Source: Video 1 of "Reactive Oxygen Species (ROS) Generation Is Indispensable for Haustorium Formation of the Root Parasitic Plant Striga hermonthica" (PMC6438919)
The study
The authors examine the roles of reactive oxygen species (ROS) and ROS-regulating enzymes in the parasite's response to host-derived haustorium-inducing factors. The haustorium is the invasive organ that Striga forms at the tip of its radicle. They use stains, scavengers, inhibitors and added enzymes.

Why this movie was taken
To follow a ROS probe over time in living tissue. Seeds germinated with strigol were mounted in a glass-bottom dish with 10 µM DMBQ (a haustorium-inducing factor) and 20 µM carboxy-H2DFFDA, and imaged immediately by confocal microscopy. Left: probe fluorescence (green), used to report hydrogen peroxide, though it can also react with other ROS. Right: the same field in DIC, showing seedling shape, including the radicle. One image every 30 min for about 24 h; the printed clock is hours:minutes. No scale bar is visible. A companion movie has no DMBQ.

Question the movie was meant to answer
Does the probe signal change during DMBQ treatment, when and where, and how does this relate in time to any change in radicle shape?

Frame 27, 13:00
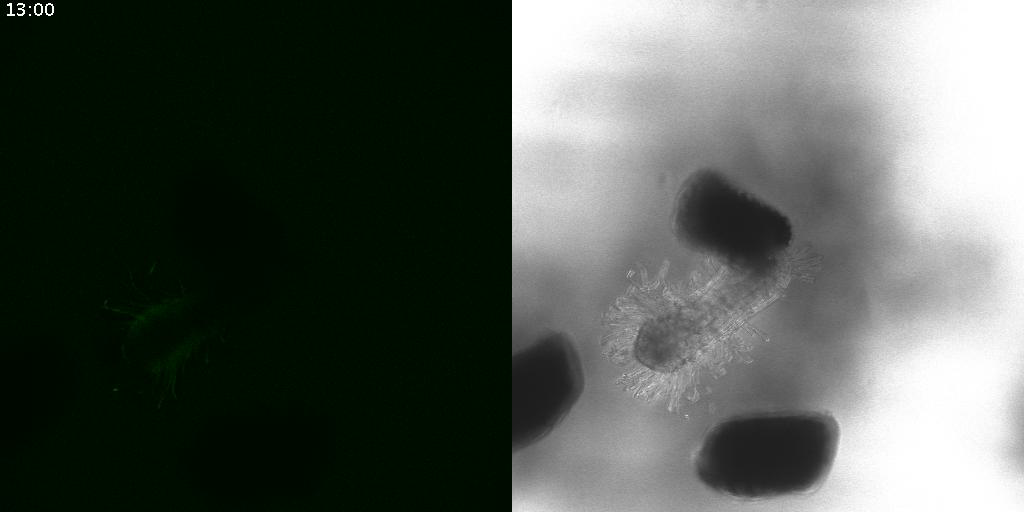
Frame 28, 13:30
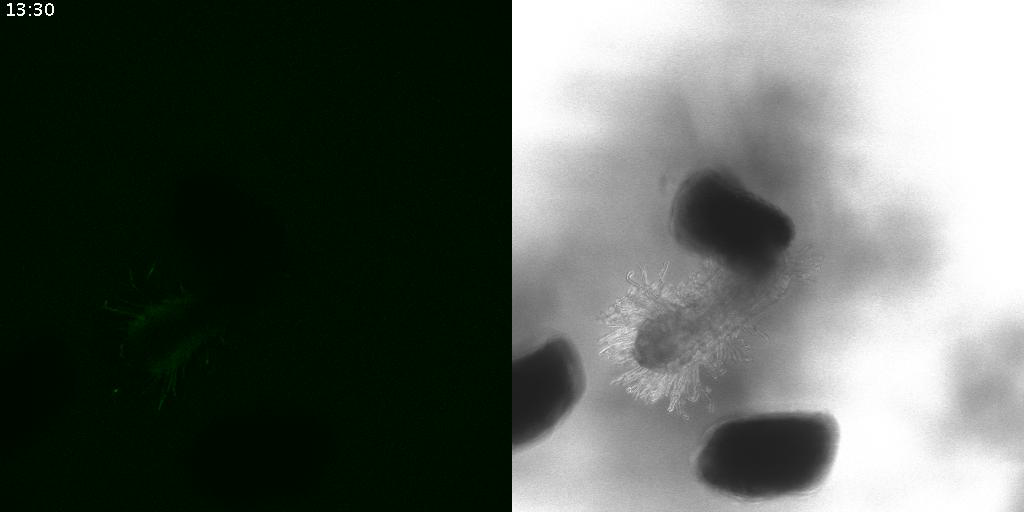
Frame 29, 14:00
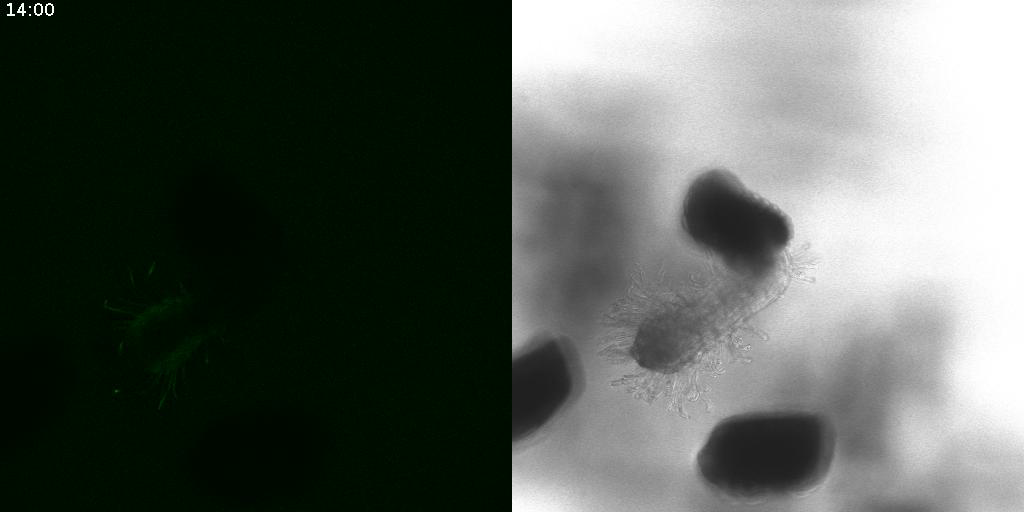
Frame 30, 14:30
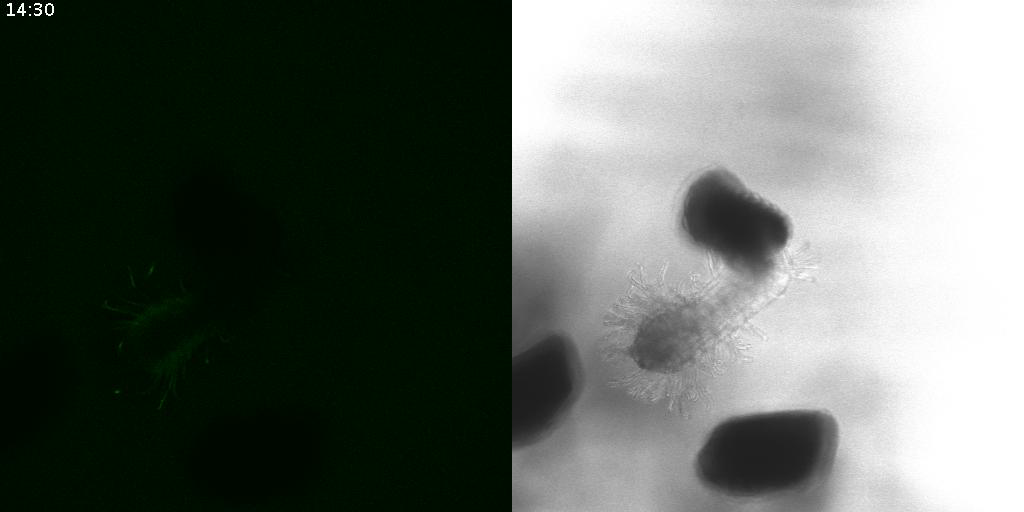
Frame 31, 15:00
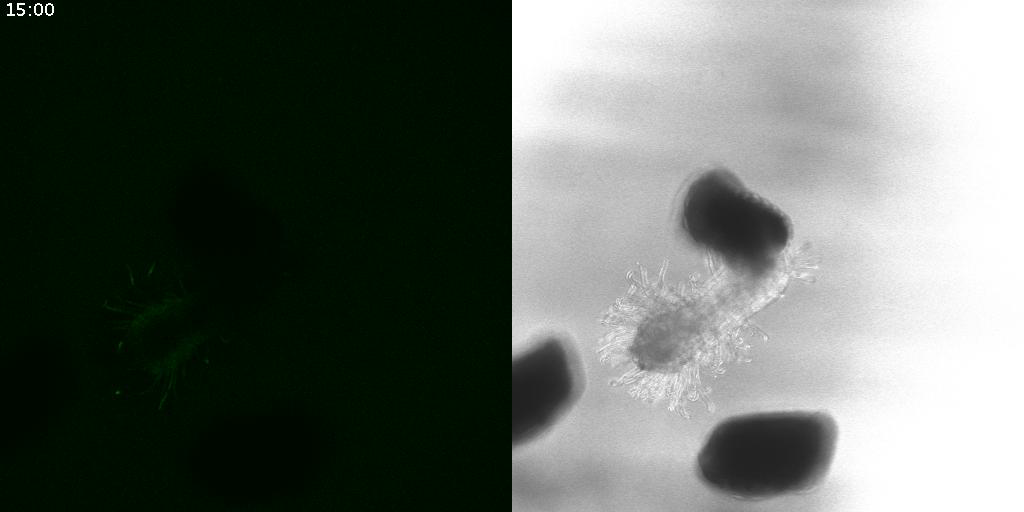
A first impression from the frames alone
Neighbouring finished hairs of similar form diverge strongly in ROS-probe signal. Frames show: two seed-side hairs brighten from about 13:00 and strongly after 17:00 to the end, while many hairs of similar length nearby stay dim and none of them lengthens. Established: the probe is de-esterified and trapped in cells, reacts with several oxidants and accumulates. Inference: after growth stops, single epidermal cells enter different redox states. Age, esterase activity, peroxidase content or loss of redox control could set the difference. Dye uptake, retention, or these hairs simply lying in the optical section could look the same.

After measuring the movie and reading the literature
Neighbouring parasite hairs light up very unequally
In one Striga seedling, 2 of 11 measured hairs kept getting much brighter with an oxidant-sensitive dye after they had stopped growing, but the movie cannot tell whether this means more oxidants, more trapped dye, or hairs tilting into the imaged slice.

The deciding tests, a z-stack, a loading-control dye, a ratiometric sensor, a viability stain and a second DMBQ time-lapse, do not exist in these files. The cause is therefore untested, and everything below concerns 11 hand-picked hair segments of one haustorium.

Striga hermonthica, a root parasite, grows hairs around its swollen radicle tip when given the host signal DMBQ. The first reader saw two finished hairs brighten with an oxidant-sensitive dye while similar neighbours stayed dim.

The divergence is there. From about 13:30 to 24:00 hairs A and B rose 8.6- and 11.7-fold above local background; the medium rose 2.1-fold. Of the five hairs brightest at the start, these two climbed and three (D, G, K) rose only 1.2- to 2.4-fold. A and B did not measurably lengthen, apart from outlier readings for B. Saturation is negligible.

The description needs narrowing. Final signals are graded, and five of eleven hairs rose more than eightfold, three of them late and from near noise. Of five hairs picked in transmitted light, three showed no resolved green signal, as hairs outside the slice would. Compression distorts faint hairs and cuts B at a block edge.

Focus is only partly excluded. Widths stayed nearly constant and A's transmitted-light sharpness did not improve. But A and B shifted sideways by 1 to 1.5 pixels, B's transmitted-light view changed, and A's lit stretch spread toward its base. Slow tilt into the slice keeps about 20%.

The redox reading cannot be decided. The probe must enter, be cleaved, be oxidised and be kept, and its product builds up (established). Medium fluorescence climbs from 8 to 30, against 8-9 in the control field. By eye, another diacetate dye also lights one or two hairs strongly. Unequal loading or retention is the simplest reading (inference, about 55%); true redox divergence about 15%. Dead root hairs score negative with a related dye, which makes death less likely, without excluding plasmolysis.

The no-DMBQ movie has no haustorial hairs and cannot test repetition. Stills of other seedlings look uneven.

The paper reports hair fluorescence from 14 h, covering the haustorium by 24 h, and Figure 3 shows these two hairs without comment. A review says apical oxidants fall when root hairs stop growing; an accumulating dye need not follow. What remains new is a per-hair measurement, not a mechanism.

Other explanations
1. Optical section, tilt or slow bending (about 20%). For: thin fluorescence slice; 3 of 5 DIC-picked hairs with no resolved green; 1-1.5 px lateral shifts, B's changing DIC match, A's lit stretch spreading. Against: near-constant widths, no DIC sharpening of A, and curves that cross D and G; fixed offsets cannot cross, but differential tilt can.
2. True single-cell redox divergence (about 15%). For: A and B diverge after measurable lengthening ends. Against: accumulating non-ratiometric probe, graded values, no loading control, one seedling.
3. Dying, damaged or plasmolysed hairs (about 8%). For: signal fills only a distal stretch of A and B. Against: no collapse seen in DIC; PMC6888703 scores dead root hairs as FDA-negative. That paper also notes retracted but FDA-positive hairs under salt (plasmolysis), so this is not excluded. No viability stain.
4. Codec or display artefact (about 2%). Block edges distort outlines, but both bright hairs appear in published Fig. 3.

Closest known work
NEAREST: PMC6438919 (source; opened): same seedling, hair signal reported as a population. What is left as new is only the per-hair measurement: 2 of 11 hairs outgrow the rest, with graded, staggered rises.
PMC6888703 (passages opened): scores individual root hairs by FDA fluorescence as viable, PCD or necrotic, so hair-to-hair esterase-dye differences are an established readout. Different dye, species and stress; no time-lapse divergence in the passages read.
PMC12329188 (passages opened): H2DCFDA is higher in trichoblasts than atrichoblasts and strongest subapically; no divergence between finished neighbouring hairs in the passages read.
PMC9359386 (passages opened): apical ROS falls when root hairs stop growing. Here signal keeps rising, but with an accumulating probe, so no direct contradiction.
PMC8147027 (passages opened): in hepatocytes, DCF uptake, poor retention and formation in medium skew the readout.
PMC5660854 (passages opened): cell walls influence ROS/RNS probe uptake.
PMC8070214 (passages opened): DMBQ reported toxic to Striga radicles at 50 uM or more; 10 uM used here.
PMC4824429 (passages opened): Arabidopsis root hairs did not fluoresce with fluo-4/AM in one panel; dye loading can limit signal.

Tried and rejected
Two discrete classes of hair: rejected, values graded. Medium rise as sole cause: rejected for A and B, which outgrow it 4- to 6-fold. Focus as sole cause: disfavoured for A, weaker for B, whose DIC view changed. Saturation: negligible. DIC sharpness as a guide to which hairs lie in the green slice: fails. Control movie as a test of hair heterogeneity: no hairs, and its seedling moves out of view. Searches on Striga hairs, between-hair ROS and dye uptake: no report of this pattern among the hits; open PMC titles and abstracts only.

